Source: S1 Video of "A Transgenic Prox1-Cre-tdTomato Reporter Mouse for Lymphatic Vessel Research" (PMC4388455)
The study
The authors make a mouse line in which Cre recombinase switches on the red fluorescent protein tdTomato, cross it with a tamoxifen-inducible Prox1-Cre-ERT2 line, and test its use for imaging and isolating lymphatic vessels and their cells.

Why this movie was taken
It tests the reporter mouse in intravital microscopy of dendritic cells (DCs). Bone marrow-derived DCs from CD11c-YFP mice (shown green) were injected into the ear pinna of a Prox1-Cre-tdTomato mouse. After 4-6 h the anaesthetised mouse's ear was filmed on an inverted confocal microscope (20x) at 37°C. Red is tdTomato, made where Prox1-driven Cre has been active; lymphatic vessels are red, but red alone does not prove a cell is lymphatic. Single panel, a z-stack view in a gridded box. One stack every 30 s for 1 h, 121 frames; clock at lower left. Scale bar 70 µm. The yellow-white bar at lower right is not explained.

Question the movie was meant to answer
Can the injected DCs be followed in living ear skin, and what do they do over an hour in the tissue and in relation to the red vessels?

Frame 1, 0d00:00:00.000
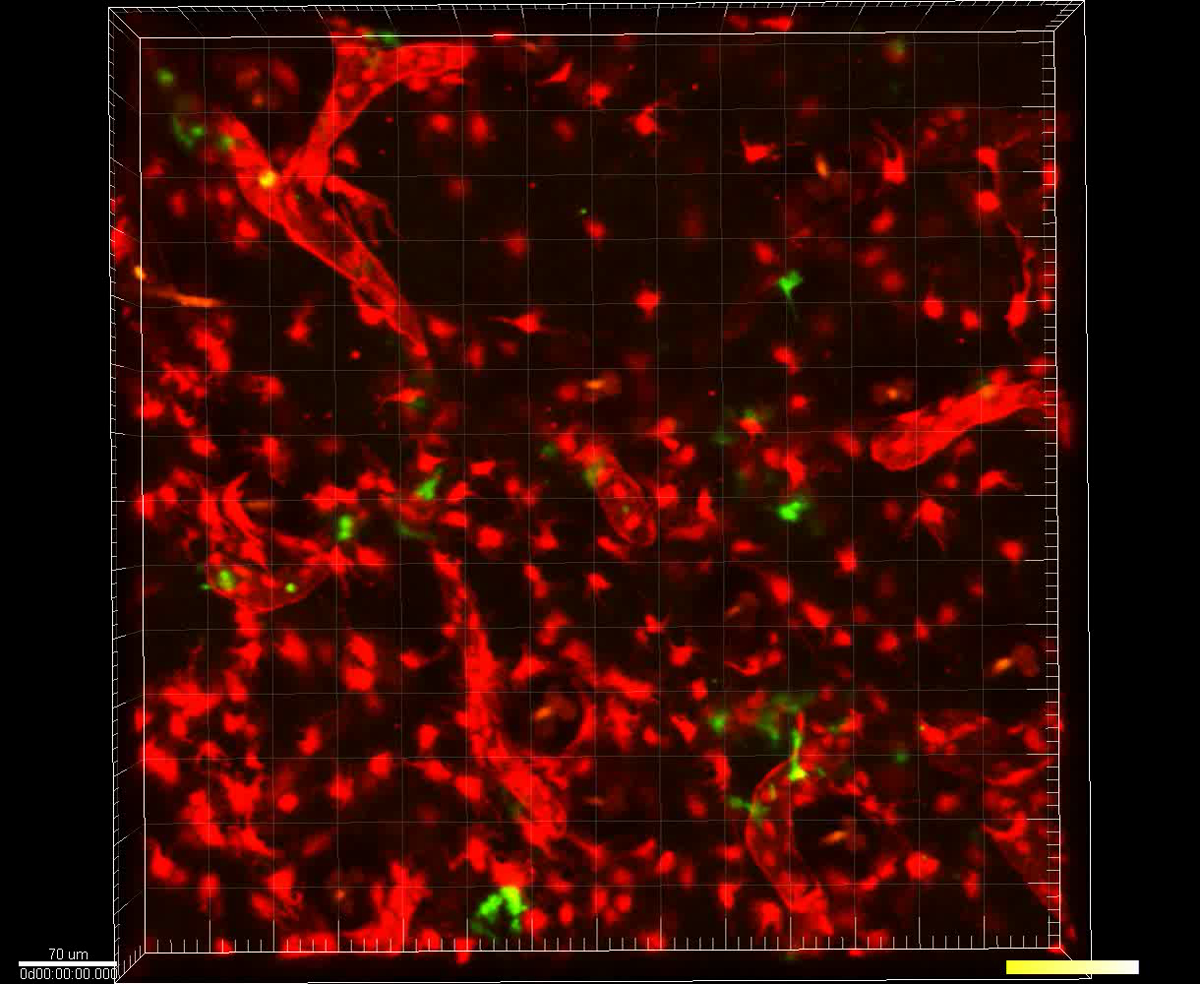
The living ear dermis holds a network of initial lymphatic capillaries, and dendritic cells (DCs) placed in the tissue a few hours ago must find those vessels to leave the skin. In other studies of mouse skin, lymphatic endothelium displays the chemokine CCL21, mature DCs sense it through CCR7, squeeze through gaps in the thin capillary wall, then crawl along the lumen toward collecting vessels and the lymph node. The movie tests whether injected DCs can be followed through any of these steps.

tdTomato outlines broad, tube-like lymphatic segments, some with apparently rounded ends, which could be blind capillary tips or places where a vessel leaves the imaged depth. Many separate rounded or branched cells between them also carry tdTomato; they record Cre activity, but their identity is open, and they look unlike vessel wall. The orange rods, often inside dark round spaces, are probably autofluorescent hairs in their follicles.

The YFP-positive DCs are sparse and patchily distributed. Some are compact, others irregular with short extensions, as expected of cells probing the matrix. Several lie in the interstitium, while others overlap vessels, including two over the curved segment in the close-up. Overlap in this view cannot separate cells inside the lumen from those above or below it, and one frame cannot show who is migrating.

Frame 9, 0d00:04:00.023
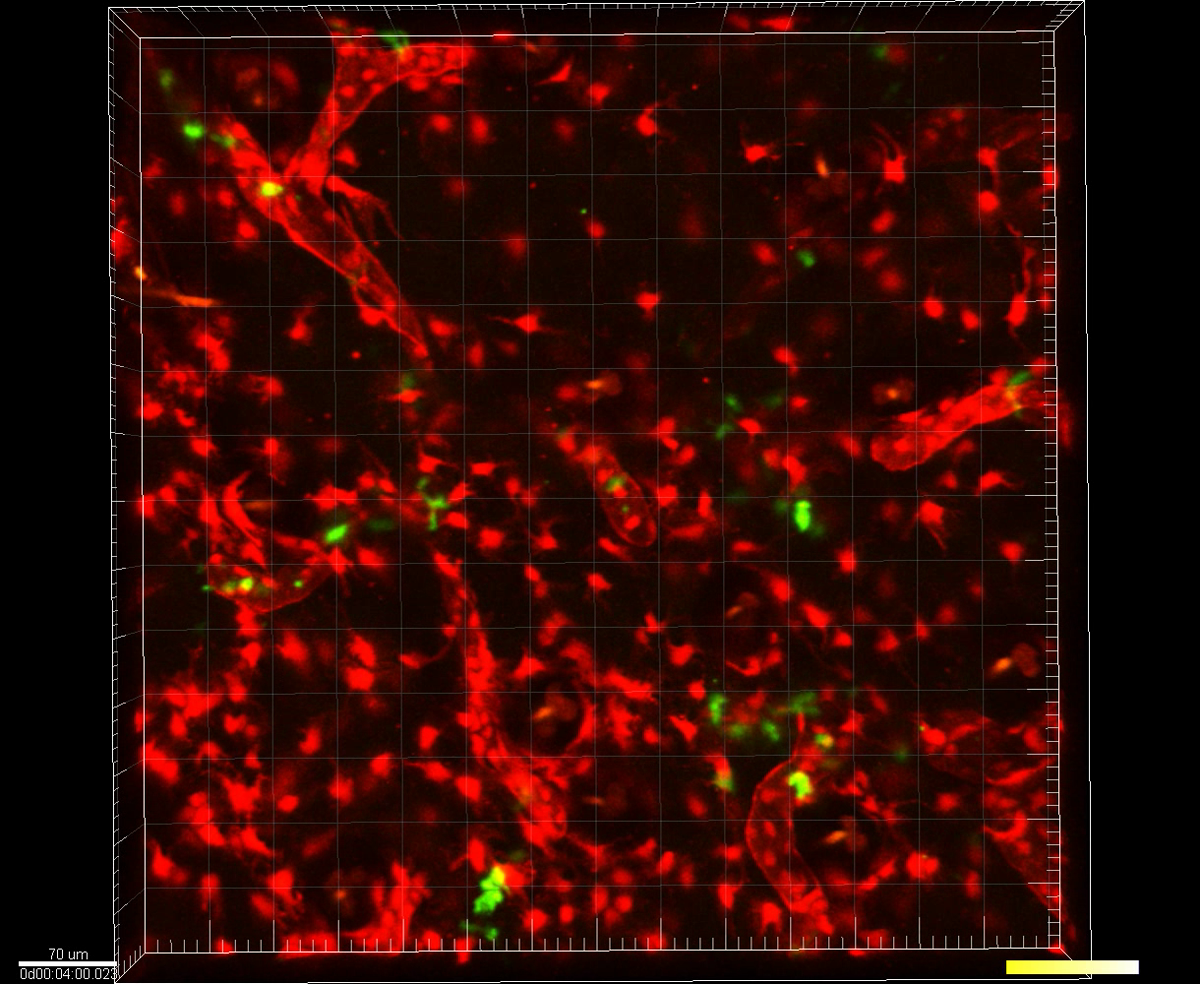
The DCs are crawling and reshaping like amoeboid cells, while the vessels and most tdTomato-positive cells stay in place, so tissue drift cannot explain the movement. At the upper end of the curved vessel, one DC begins with its body on the wall and a long process reaching into the tissue. It then draws that process in and gathers into a compact body over the vessel. Rear contraction by actomyosin probably drives this. It could be a step in wall entry, but the view does not show a crossing.

Its neighbour does the opposite, leaving the same vessel's outer edge and travelling roughly 25-30 µm away, about 6-7 µm/min in projection. That cell was therefore probably outside the lumen, and vessel contact does not commit a DC to enter.

The DC over the right-hand vessel shifts about 20 µm along it, away from the rounded end, compatible with crawling inside or along the wall. The DC at the short blunt segment instead moves obliquely from one edge onto the vessel's outline, which would fit passing above or below it as well as entry. Other interstitial DCs mainly extend and retract processes, probably probing the matrix.

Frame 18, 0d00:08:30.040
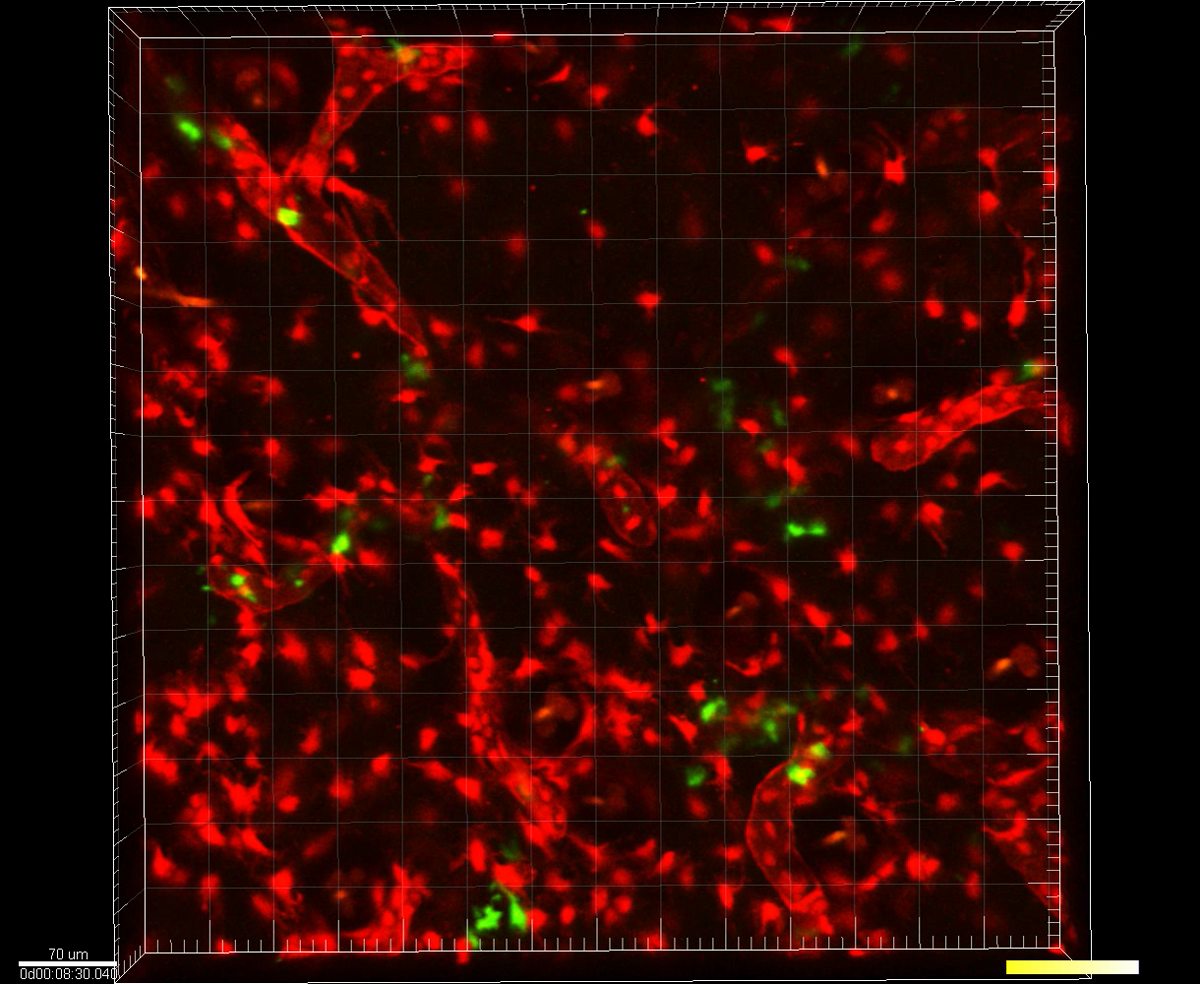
The DCs keep migrating, but in bouts rather than steadily, as expected of cells repeatedly forming and dropping a leading edge. The DC over the branched upper-left vessel first stretches back toward its sparse end for a minute or two, then reverses and runs past the junction down the main limb at roughly 10 µm/min, staying aligned with the wall. Guidance by the vessel surface, inside or outside, would explain this; the reversal argues against passive carriage by lymph. The right-hand DC stretches further along its vessel, then rounds up and stalls.

Vessel contact still gives mixed outcomes. The DC at the short blunt segment carries on across the vessel's width and comes out at the opposite edge, so it probably passed above or below the vessel without entering. At the curved vessel, two DCs draw close together at the upper end, with no resolved crossing, while the cell that left its outer edge moves another 20 µm or so away. In the interstitium, one DC swings from upright to a transverse two-lobed shape, possibly squeezing through a matrix gap, and the lowest cluster spreads apart. Small YFP spots over the vessels barely move, so they may be fragments rather than migrating cells.

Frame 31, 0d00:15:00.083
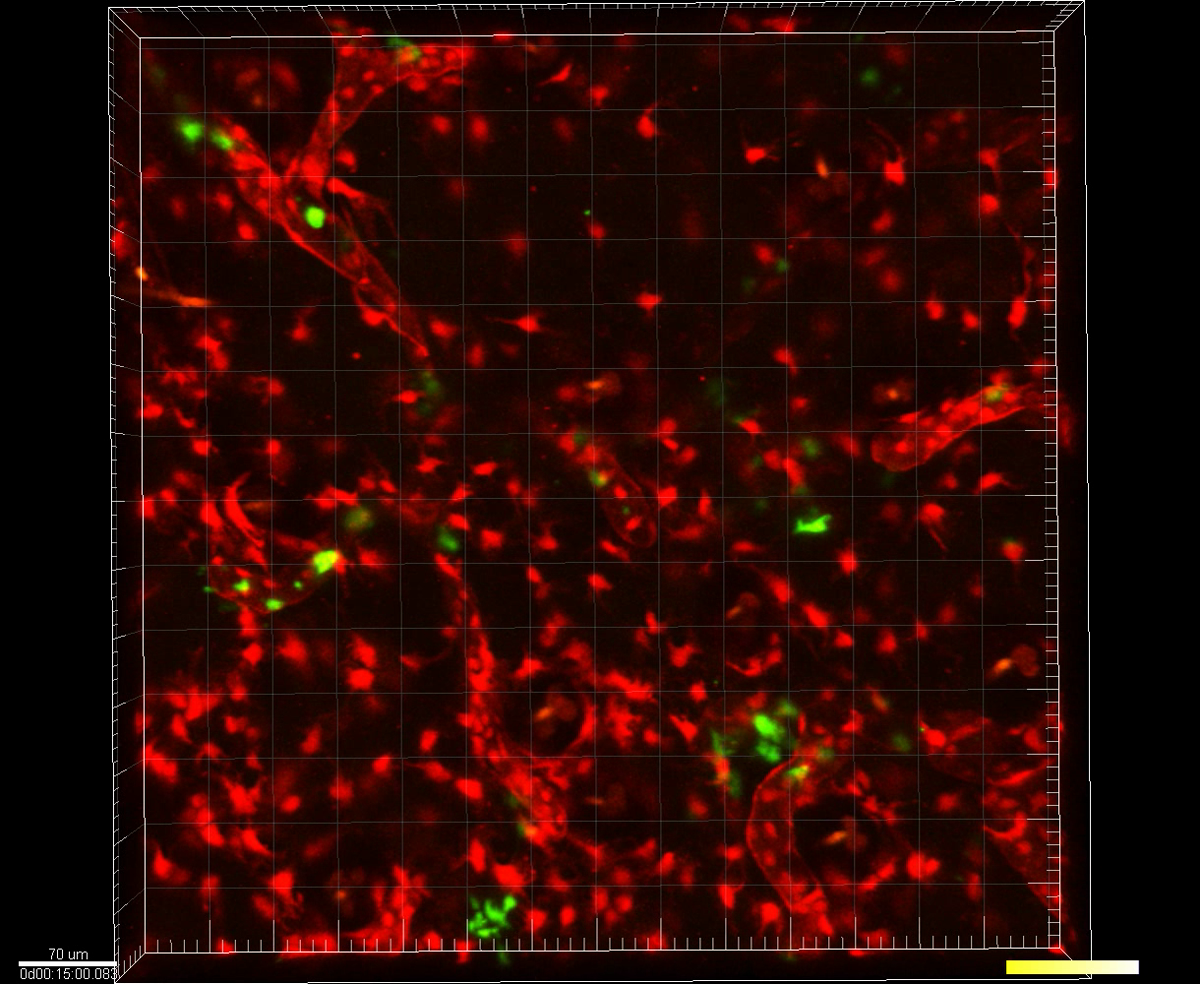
Several DCs are now closing on lymphatic vessels as others leave them, so traffic at the wall still runs both ways. At the cup-shaped left-hand vessel, a bright DC lingers just off the end for about four minutes, then slides over it and lengthens along the wall, perhaps guided by CCL21; no crossing is resolved there. A dimmer DC reaches the lower end of the long central vessel. Orthogonal sections of this same vessel end in the study's S2 Video, filmed over the same hour, place it still outside, beside the wall, so this is arrival rather than entry.

At the curved vessel the bright DC backs off some 25-30 µm into the interstitium, leaving a dimmer neighbour at the wall, while the outlying DCs swing back toward the vessel.

The upper-left DC stalls, rounds up and edges across the vessel's width. The right-hand DC crawls about 30 µm toward the rounded end; if that end is blind and the cell is inside, it is patrolling rather than draining. One small YFP spot in the cup-shaped vessel shifts along it in the last minute or so, so it may be part of a live cell.

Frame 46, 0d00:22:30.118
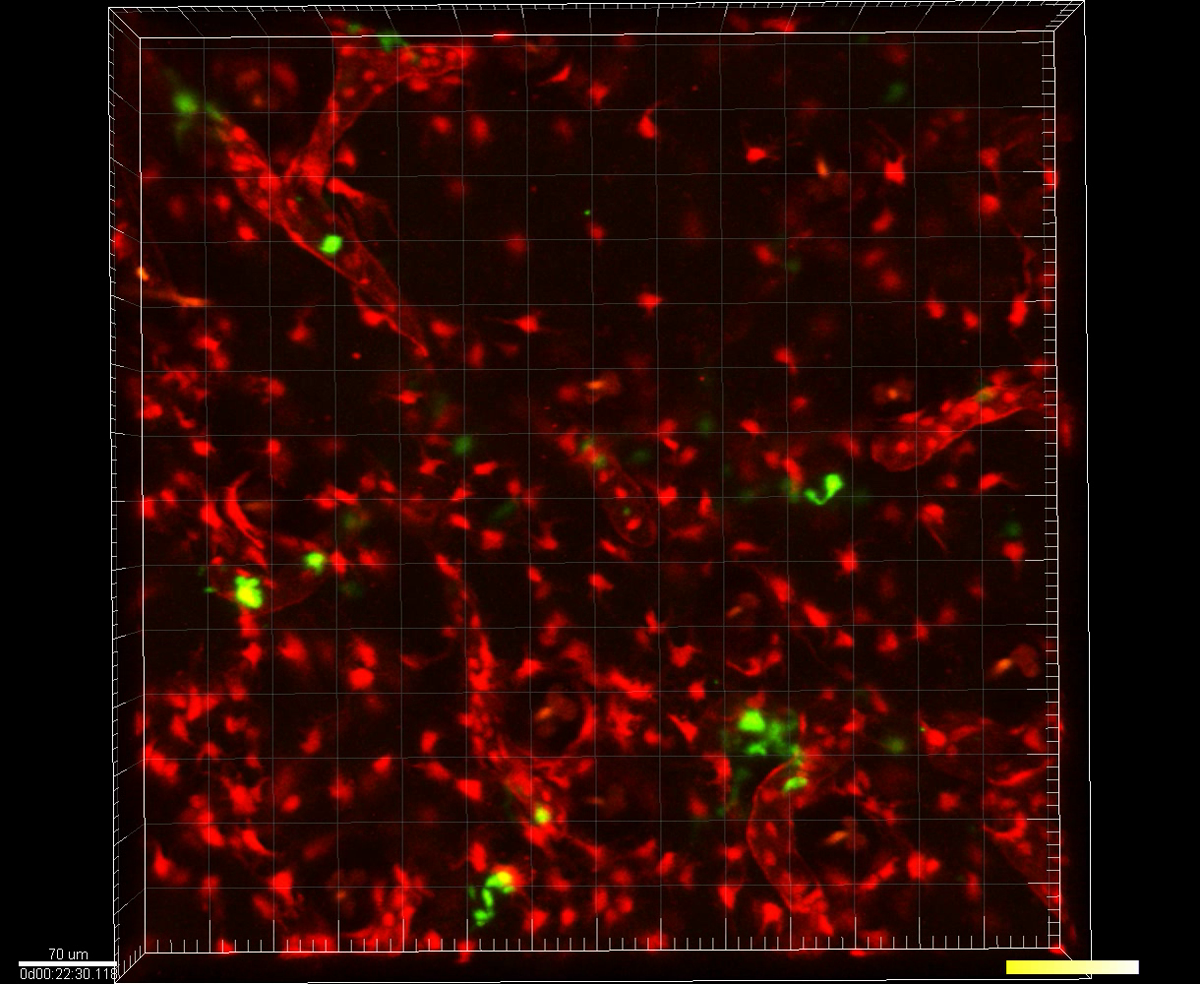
A DC is beginning to engage the wall of the long central vessel, the most informative event so far. The dim DC at its lower end brightens and rounds up. Orthogonal sections of this vessel in S2 Video show why: the cell leaves the tissue beside the vessel, moves about 6 µm in depth between 17:00 and 21:00, and lodges against the vessel with its leading edge just reaching the section through it. The authors present this cell as a DC entering the vessel. In other studies, DCs press through preformed gaps in the basement membrane, guided by CCL21 (PMC3856852).

The cup-shaped vessel acts as a track for another DC. After contracting, it runs about 50 µm along the curve in three minutes (roughly 16 µm/min), then slows, reaches the far side and draws back. Following the curve suggests guidance by the wall, inside or outside; the pullback looks more like searching than drainage. A second DC then appears at the end the first started from and compacts there, so a shared entry site is possible, though no crossing is resolved there.

Another DC crawls about 45-50 µm away from the long vessel's upper end. The upper-left DC creeps onward at only about 3 µm/min, and the curved vessel keeps its DC cluster.

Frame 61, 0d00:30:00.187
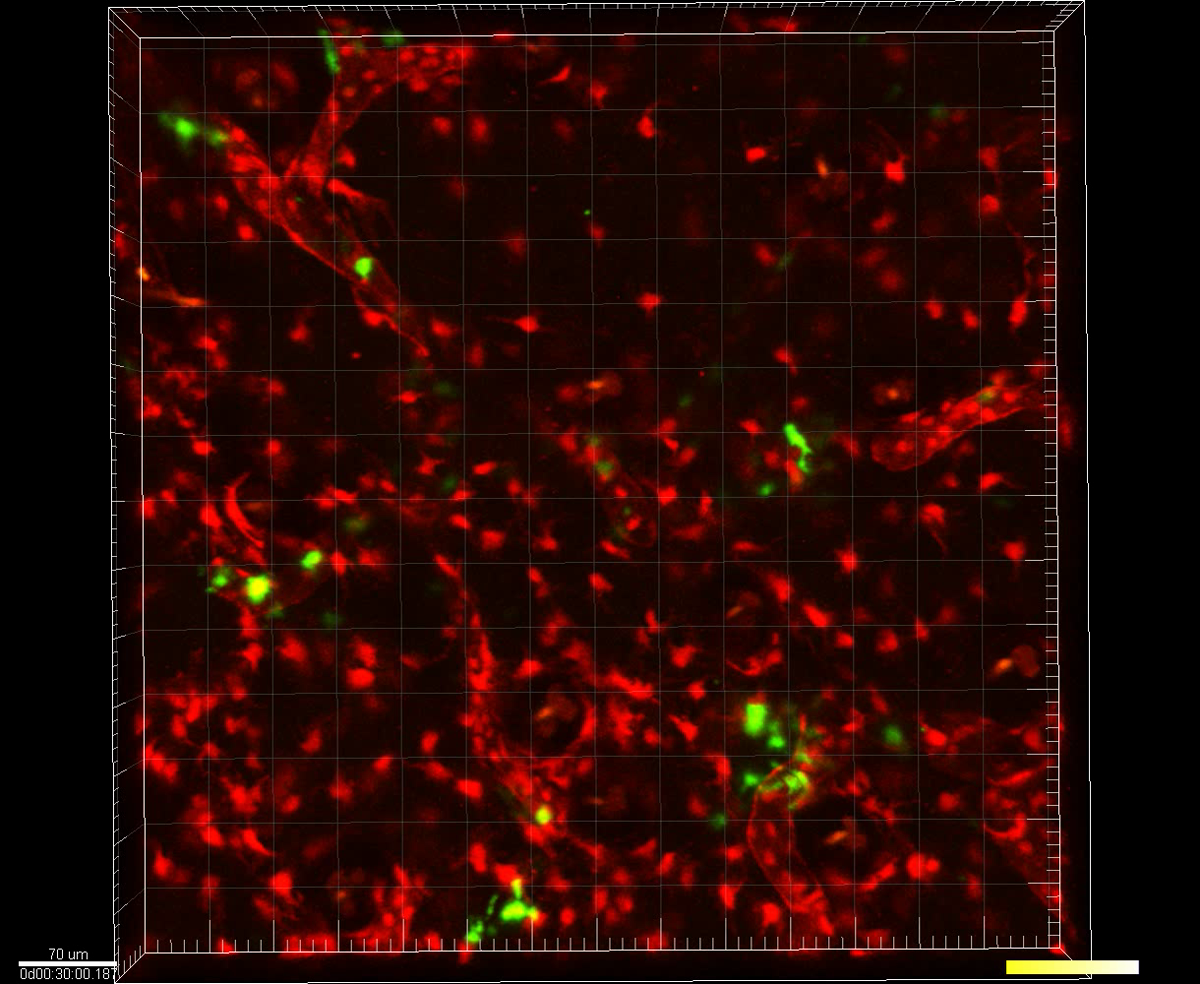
The DCs are gathering at the vessel ends, but many still search back and forth rather than drain away. At the long vessel's lower end, the DC looks arrested from above, yet it is not idle: in S2 Video's sections it stays lodged at the wall while parts of it repeatedly reach into the vessel and pull back. This fits a slow passage through a narrow gap, in which the cell body and nucleus probably take longest.

At the curved vessel, a dim interstitial DC draws in about 20 µm to the upper edge, and its neighbours spread branched processes across that end, while the brightest DC stays roughly 40 µm off in the tissue. A local CCL21 source could collect them, though no crossing is resolved there. At the cup-shaped vessel, the bright DC backs up about 20 µm along the wall and returns, supporting searching over drainage. A DC beyond the branched upper-left vessel similarly retreats, turns, and stretches back to touch its end, while the rounded DC inside that outline zigzags on at only about 4 µm/min.

The interstitial DC near the right-hand vessel stretches into a hook, then travels about 40 µm, its bulky front trailing a thin tail, passing the rounded vessel end. Proximity alone evidently does not capture it.

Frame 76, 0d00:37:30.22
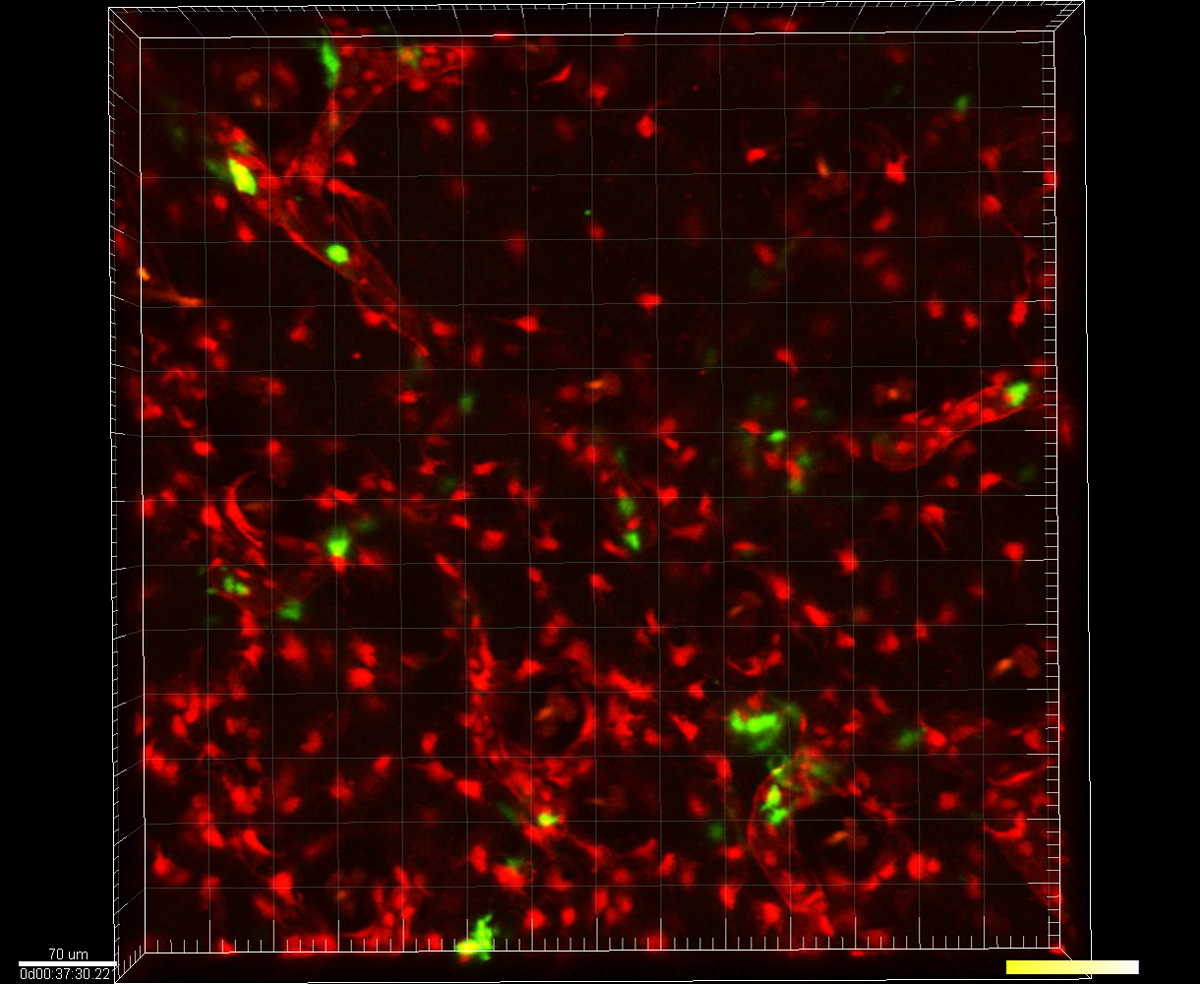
DCs now progress from tissue contact to vessel association at several sites. At the long vessel's lower end, S2 Video's sections show more of the lodged DC's body inside the vessel outline by about 37:00, so the cell is advancing inward while its position seen from above hardly changes. This is the one entry with depth evidence.

Elsewhere only the projection is available. The DC touching the end of the branched upper-left vessel pulls its body after its process, travels about 50 µm onto the vessel in four minutes, then slows and reshapes along the wall. Ahead of it, the rounded DC creeps forward, reverses and moves about 30 µm back toward the junction, more like active searching than passive carriage. Over the short blunt segment, one DC moves about 35 µm along the axis toward the tip, where a second brightens.

At the cup-shaped vessel, the bright DC runs back along the curve to meet the second DC; one bright cell then sits just beyond that end and a dimmer one lies by the wall, and which is which is lost. A DC brightens over the right-hand vessel and shifts about 20-25 µm away from its rounded end, the drainage direction if that end is blind. At the curved vessel, bright DC signal extends about 20 µm farther along one limb.

